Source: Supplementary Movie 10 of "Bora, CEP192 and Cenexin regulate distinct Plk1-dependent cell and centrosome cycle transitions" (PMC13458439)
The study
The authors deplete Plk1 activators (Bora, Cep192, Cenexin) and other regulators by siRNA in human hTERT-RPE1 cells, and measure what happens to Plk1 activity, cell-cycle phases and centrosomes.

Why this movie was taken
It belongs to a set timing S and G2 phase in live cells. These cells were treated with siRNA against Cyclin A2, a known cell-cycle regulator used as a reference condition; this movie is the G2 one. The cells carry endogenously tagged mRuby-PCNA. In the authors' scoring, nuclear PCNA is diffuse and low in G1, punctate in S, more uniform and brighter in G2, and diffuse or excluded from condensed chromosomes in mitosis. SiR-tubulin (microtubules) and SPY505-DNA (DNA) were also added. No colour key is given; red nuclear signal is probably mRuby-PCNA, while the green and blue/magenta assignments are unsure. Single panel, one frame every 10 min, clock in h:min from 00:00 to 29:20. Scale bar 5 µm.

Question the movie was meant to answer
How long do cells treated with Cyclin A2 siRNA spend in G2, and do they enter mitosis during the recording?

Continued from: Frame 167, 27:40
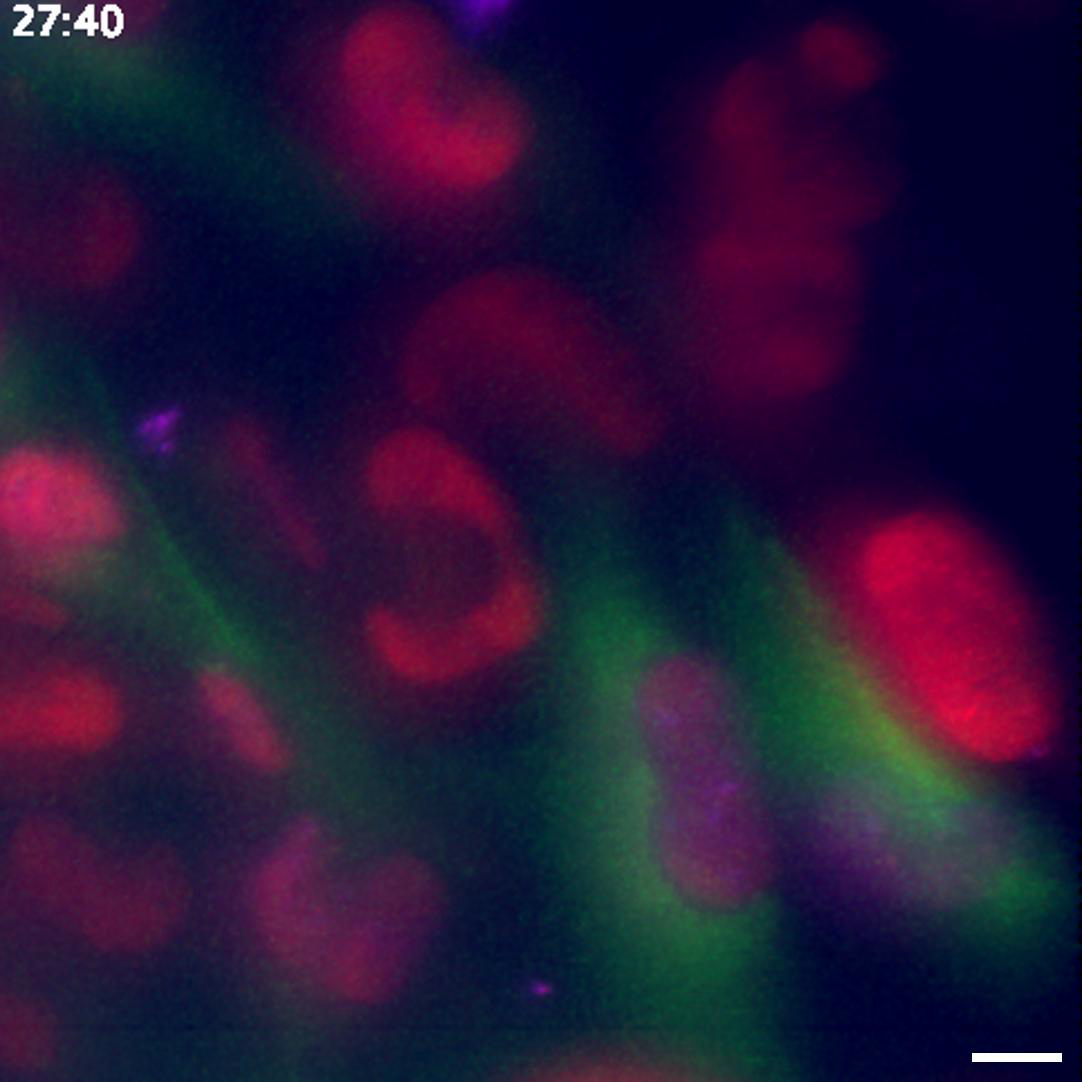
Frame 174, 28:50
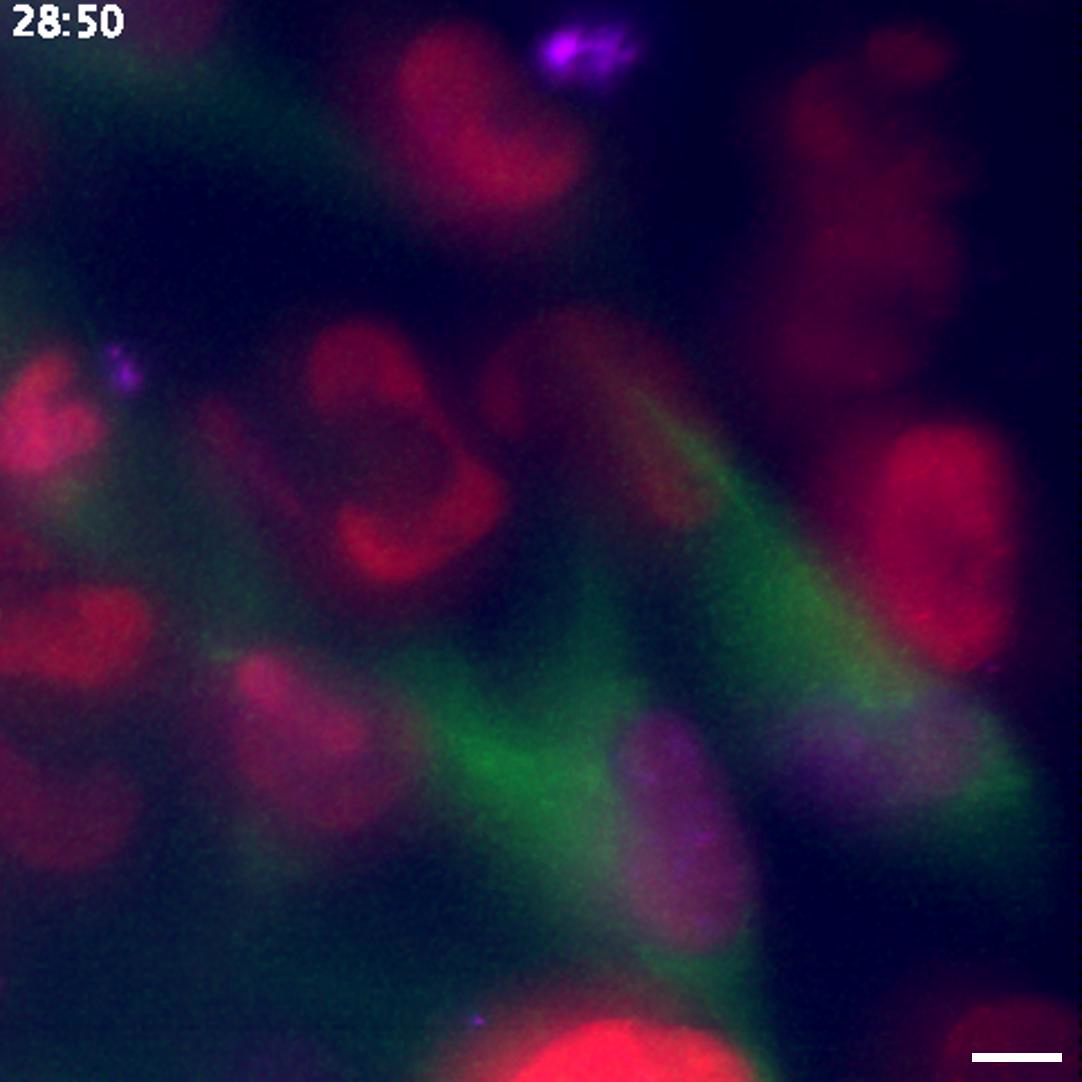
No cell enters mitosis over these 70 minutes, and the central cell starts another migration step. From 28:00 its microtubules extend a thin strand toward the slender nucleus, which becomes a broad protrusion by 28:50 while the older upper branch narrows. Its nucleus loses its waist and becomes oval, so the earlier squeezing was reversible. Counted from the loss of its last clear focus at about 05:10, its G2 is now 23 h 40 min, still fitting arrest or exit from G2.

The newcomer lengthens its tapered process by about 11 µm, across a dim neighbouring nucleus, while its own nucleus follows only about 4 µm, so microtubule-led polarization continues.

The kidney-shaped nucleus moves about 6 µm with few clear PCNA specks, possibly because replication or repair is ending. An indented nucleus slides roughly 9 µm beneath or over the slender one; this is overlap, not fusion. A rounder nucleus near the fading strand becomes deeply notched by 28:50, without chromosome condensation, so cytoskeletal deformation is likelier than division.

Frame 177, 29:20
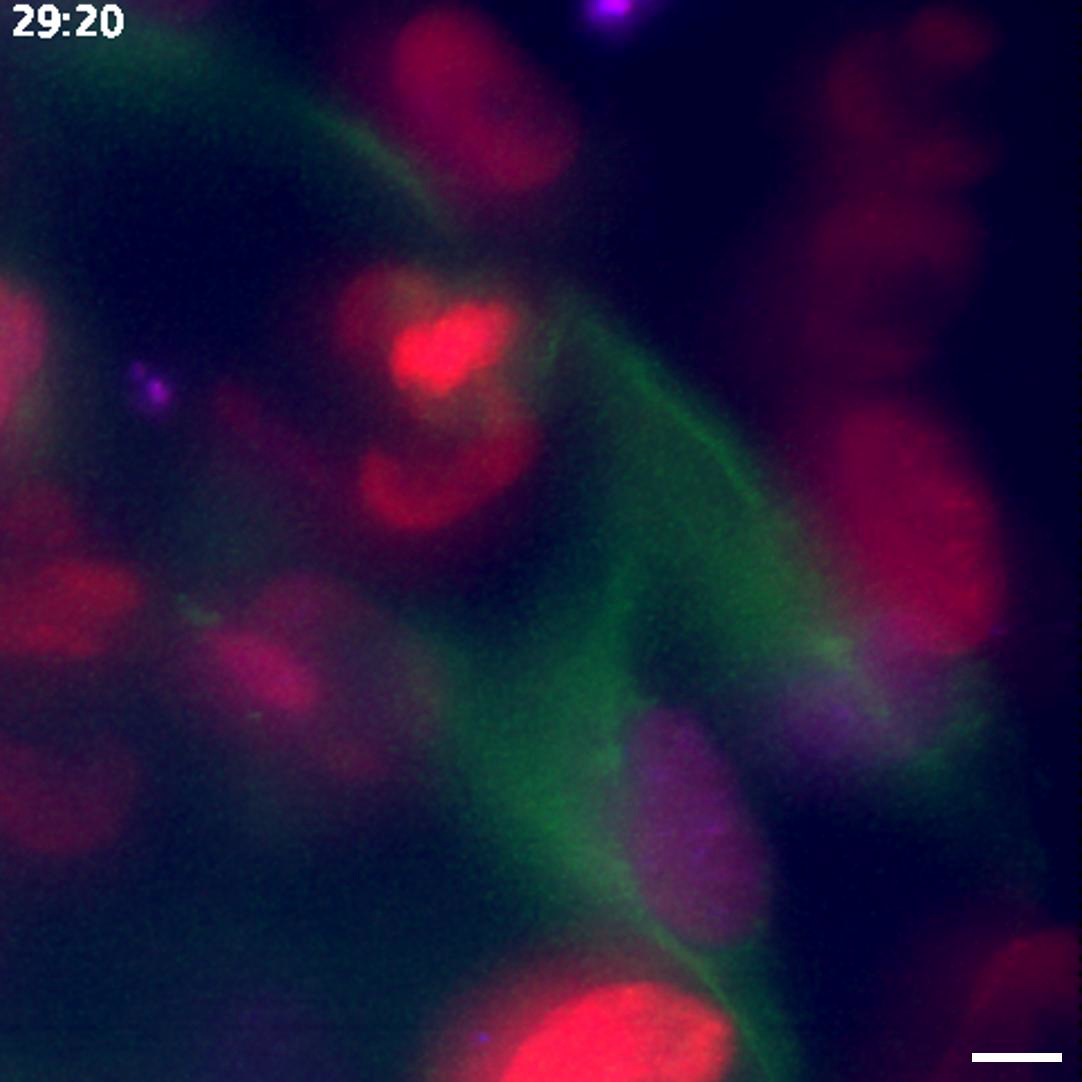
The central cell ends the recording in interphase, with an oval, intact nucleus, while a neighbour probably begins to die. Counted from the loss of its last clear focus at about 05:10, the central cell has gone at least 24 h 10 min without mitosis. Its forward microtubules spread from a dense bundle into a broader, fainter sheet, so its migration continues.

The dim nucleus under the newcomer's process disappears by 29:00, as a compact, intensely PCNA-positive body almost 9 µm long appears over the kidney-shaped nucleus. It shortens to about 7 µm and becomes lobed by 29:20; the DNA stain brightens in the same place, and a faint rounded tubulin haze surrounds it. Rapid apoptotic shrinkage of that nucleus would fit, although a cell drifting in is possible. Mitosis is less likely, because PCNA stays with the DNA instead of being excluded from it and no spindle forms, but the movie stops before the outcome.

These cells therefore support prolonged arrest or exit from G2 after Cyclin A2 depletion, but cannot separate them.

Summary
In RPE1 cells, PCNA clamps gather where DNA is copied and disperse when replication ends; CDK activity and Plk1 then drive mitosis. From other work, Cyclin A2 supports both S phase and mitotic entry, and acts on Plk1 through Bora (PMC7812317). At 00:00 the central cell held one strong late-replication PCNA focus, which had shrunk to small specks by 02:00; a second focus was brightest near 03:30 and 04:40 and was gone by about 05:10. Its nucleus then kept nearly even PCNA, with no chromosome condensation, rounding or spindle up to 29:20.

It stayed motile instead. Its microtubules built processes at 10:40 to 14:20, its nucleus slid along them at 16:40 to 21:20, and it paused, then probably repolarized from 24:30. A kidney-shaped neighbour kept PCNA foci from 12:20 to about 25:00. Drifting condensed DNA at about 19:50 to 21:20 was probably debris from dead cells. At 29:00 to 29:20 a compact PCNA-rich body appeared, more likely dying than dividing.

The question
The movie answers partly. No followed cell clearly entered mitosis. The central cell spent at least 24 h 10 min without mitosis after its last clear focus. This is a minimum, because the recording stops first; if the cell left G2 silently, its true G2 was shorter. In the paper's control G2 movie, one cell built a spindle about four hours after losing its foci. The key frames are 00:00 (first focus), 04:40 and 05:10 (second focus, then lost), and 12:20, 18:10, 23:00 and 29:20 (intact nucleus, interphase microtubules). The central nucleus moves in short steps and can be followed throughout, so its identity is fairly sure; most neighbours come and go. The delay agrees with other work, where removing Cyclin A2 in G2 prevents mitotic entry in RPE1 cells (PMC7265243). One treated and one control cell, without a knockdown measurement, cannot prove the cause.

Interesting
First, does the central cell stay in G2? Relative to its DNA stain, PCNA rises by roughly a third between about 05:20 and 12:00, as might be expected in G2, but by 29:20 it is back near its 05:20 level. This could mean silent exit into a G1-like state. Confidence is low, since dye loading, bleaching and glare from the bright nucleus also change this ratio. Cyclin B1 and APC/C-reporter imaging, plus p21 staining and DNA content, would test it.

Second, the kidney-shaped nucleus keeps PCNA foci for over twelve hours, while foci clear by about 04:30 in the control S-phase movie. The indented nucleus seen first also keeps about a dozen specks for nine hours. This suggests very slow or stalled replication, or repair; in other work Cyclin A2-depleted cells lose foci gradually instead of sharply (PMC7812317). The persistence is fairly sure; its cause is not. EdU pulses with γH2AX and RPA staining would separate these.

Third, many nuclei are lobed or C-shaped, and one accompanies a small PCNA-positive body (18:10, 23:00). Earlier division errors or a weakened lamina under migration forces could explain this. The shapes are clear, but a link to Cyclin A2 is a guess. Compare control siRNA cells, stain lamins and centromeres, and inhibit myosin.

